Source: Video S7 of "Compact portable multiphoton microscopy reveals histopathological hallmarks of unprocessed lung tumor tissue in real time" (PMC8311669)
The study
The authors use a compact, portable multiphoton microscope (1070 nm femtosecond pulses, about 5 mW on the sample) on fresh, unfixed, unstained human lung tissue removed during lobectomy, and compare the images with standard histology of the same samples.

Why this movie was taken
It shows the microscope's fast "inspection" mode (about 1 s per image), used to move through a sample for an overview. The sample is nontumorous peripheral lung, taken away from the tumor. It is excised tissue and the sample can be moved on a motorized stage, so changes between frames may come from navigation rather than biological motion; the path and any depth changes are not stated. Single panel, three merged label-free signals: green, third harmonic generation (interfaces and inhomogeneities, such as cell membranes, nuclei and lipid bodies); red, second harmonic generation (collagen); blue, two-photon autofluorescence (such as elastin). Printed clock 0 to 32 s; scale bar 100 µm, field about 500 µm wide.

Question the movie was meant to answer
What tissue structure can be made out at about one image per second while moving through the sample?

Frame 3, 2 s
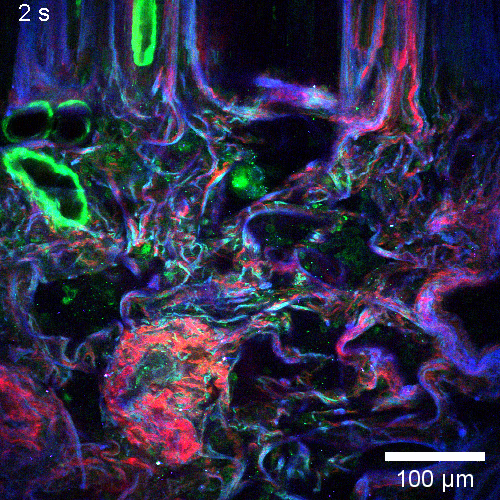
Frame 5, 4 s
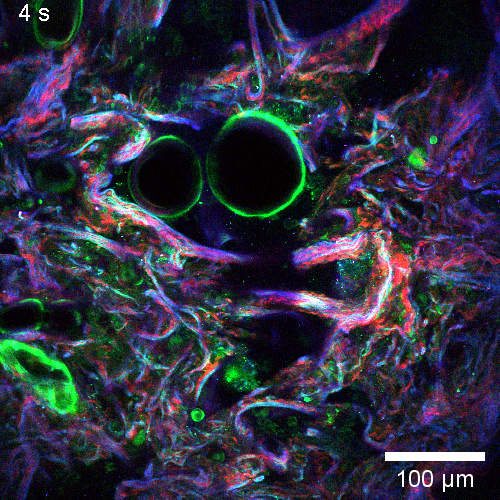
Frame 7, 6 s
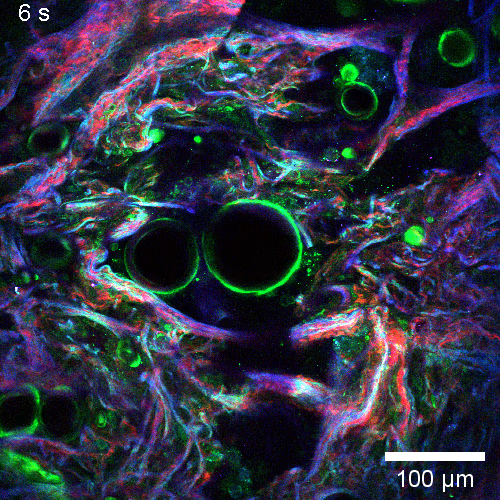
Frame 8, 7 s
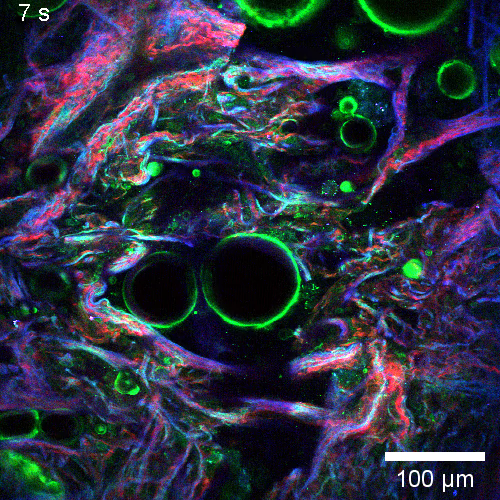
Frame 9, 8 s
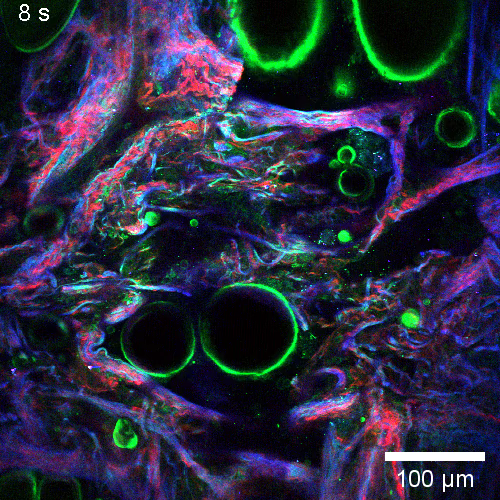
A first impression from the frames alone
Some strongly rimmed profiles are crumpled rather than round: possible bubbles or droplets with a stiff interfacial skin. Seen: most third harmonic-rimmed profiles are smooth circles or ovals, but two are persistently irregular. The first is long and angular with a thick, uneven rim. It keeps that outline in frames 3 and 4, where its part of the field barely moves, so scan distortion does not explain it. The second has a scalloped, lobed rim through the resting frames 12-17. The notes mainly treat the rimmed bodies as one soft-interface family. Established: a clean gas or oil interface under tension rounds up, whereas a compressed, jammed surfactant or protein film can carry shear and wrinkle. Inference: the crumpled profiles may be shrinking bubbles coated with compressed surfactant, squeezed bodies, or cut, cell-lined spaces. If the skin reading holds, label-free third harmonic could report film mechanics in fresh human lung.

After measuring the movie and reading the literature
Misshapen lung bubbles may be squeezed or skimmed
Two bright-rimmed bodies in fresh human lung really are misshapen, but neither was scanned in depth; in another scan from the same paper, two of two bubbles followed through depth also look irregular where they are cut shallowly or wedged between fibres, so a stiff surfactant skin is not needed to explain at least the first.

What would decide the matter, a depth stack of these two bodies, does not exist in the files, so the cause of their shape is untested.

Fresh peripheral lung collapses once removed, and leftover air breaks into bubbles among elastin and collagen. The source paper calls the round, bright third-harmonic outlines most likely air bubbles in surfactant-like fluid. The first reader noticed that a few outlines are not round and suggested a stiff surfactant skin.

The shapes are real. Of ten hand-picked bodies, three are irregular: the two named and a milder teardrop. In frames 3 and 4 the field around the first body is still to half a pixel, yet it is angular, with aspect 2.5, a 12 um rim and 11-12% deviation from an ellipse. The lobed second body deviates by about 13% in still frames 12 and 14. Seven round bodies deviate by 2-6%. Frames 5-6 and 18-21 are cut off or stretched and carry no weight.

The skin does not follow. In Video S1, two of two bodies followed through depth start as irregular patches crossed by fibres. The smaller ends as an egg-shaped ring held between fibres and collagen, its deviation falling from 11% to 7%. The larger falls from 13% to 6% between 38 and 58 um. Fig. 2A shows the ragged stage without comment. The optical section also changes in the inspection movie itself: one round neighbour of the second body turns from disc to ring to disc between frames 19 and 24.

Several measurements cut against a simple account. The larger S1 body rises again to 10% at 66 um, where the trace is disturbed. The smaller never becomes as round as the seven round bodies and its rim does not thin steadily. The first body is more elongated than any S1 slice measured. The second has a thin 6 um rim, so skimming does not explain it, and stays as irregular when the section changes. Both interiors are brighter than those of round bodies, and the second contains dim round patches.

I read the first as a squeezed bubble cut near its cap (70%), since fibres lie along it and a thin autofluorescent line crosses it. The second is open between a dented bubble (45%), a bubble cluster and a cell-containing space. Crumpling lipid shells are known in vitro (PMC6413238), but no shrinkage, label or unconfined irregular bubble is shown here. The interest is low.

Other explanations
Estimates; those for body 2 are not exclusive.
(a) Bubble with a jammed, shear-bearing surfactant skin, about 4%. For: closed non-round outline persists; lipid shells crumple in vitro. Against: no shrinkage or wrinkling seen, 7 of 7 hand-picked round bodies are within 6% of an ellipse, body 1 is touched by fibres, 2 of 2 S1 bodies are irregular without needing a skin. Not excluded: no stack, pressure change or label.
(b) Body 2 as several touching bubbles or a bubble with satellites, about 30%. For: lower lobe looks like a small separate ring in frames 22-24. Against: not resolved in depth.
(c) Body 2 as a cell-containing or cell-lined space, about 20%. For: dim round patches inside, partly open rim, brighter interior. Against: no obvious collagen/elastin coat, unlike the artery of Fig. 2E,F.
(d) Body 1 as a vessel or cell-lined space, about 15%. For: long shape, aspect above any S1 bubble measured, adjoining fibres, hazy interior. Against: strong continuous third-harmonic rim like the bubbles.
(e) Compressed lipid droplet or fat cell, about 5-10% for either. For: THG also marks lipid. Against: authors read similar bodies as air.
(f) Scan distortion: excluded as the main cause in frames 3-4 and 12-14, real in 5-6 and 18-21.

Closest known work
Nearest opened: PMC8311669 (source): same kind of body, called air bubbles; an irregular one is displayed in Fig. 2A but not discussed. Left as new: only the explicit description of two irregular outlines in Video S7.
PMC6413238 (relevant passages opened): lipid-shelled gas microparticles losing air crumple and pop back to spherical by shedding lipid. Same physics as the proposed skin; differs in being a single particle in a micropipette study, watched over time as it shrinks.
PMC10955835 and PMC5501608 (not opened; search summaries only): coated microbubbles buckling or folding. Not lung tissue.
PMC6267411 (not opened; search summary only): alveolar micromechanics and surfactant.
Pena et al. and Debarre et al., cited by the source for THG of air in lung, were not found in the searches and not checked.

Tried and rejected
Threshold segmentation of dark interiors missed many bodies, including body 2 and most in frames 5, 8, 22-24; replaced by a radial ridge trace. First body-2 crops were off-centre and redone. Body 1 frames 5-6 and body 2 frames 18-21 dropped (cut-off or stage-motion stretch). The S1 trace at z 54 failed on the filled cap (R 8.6 um, deviation 0.519) and is not used. Searches for non-round surfactant bubbles in lung tissue gave no match. An earlier stronger claim that skimming explains both bodies was withdrawn, because body 2's rim is thin.

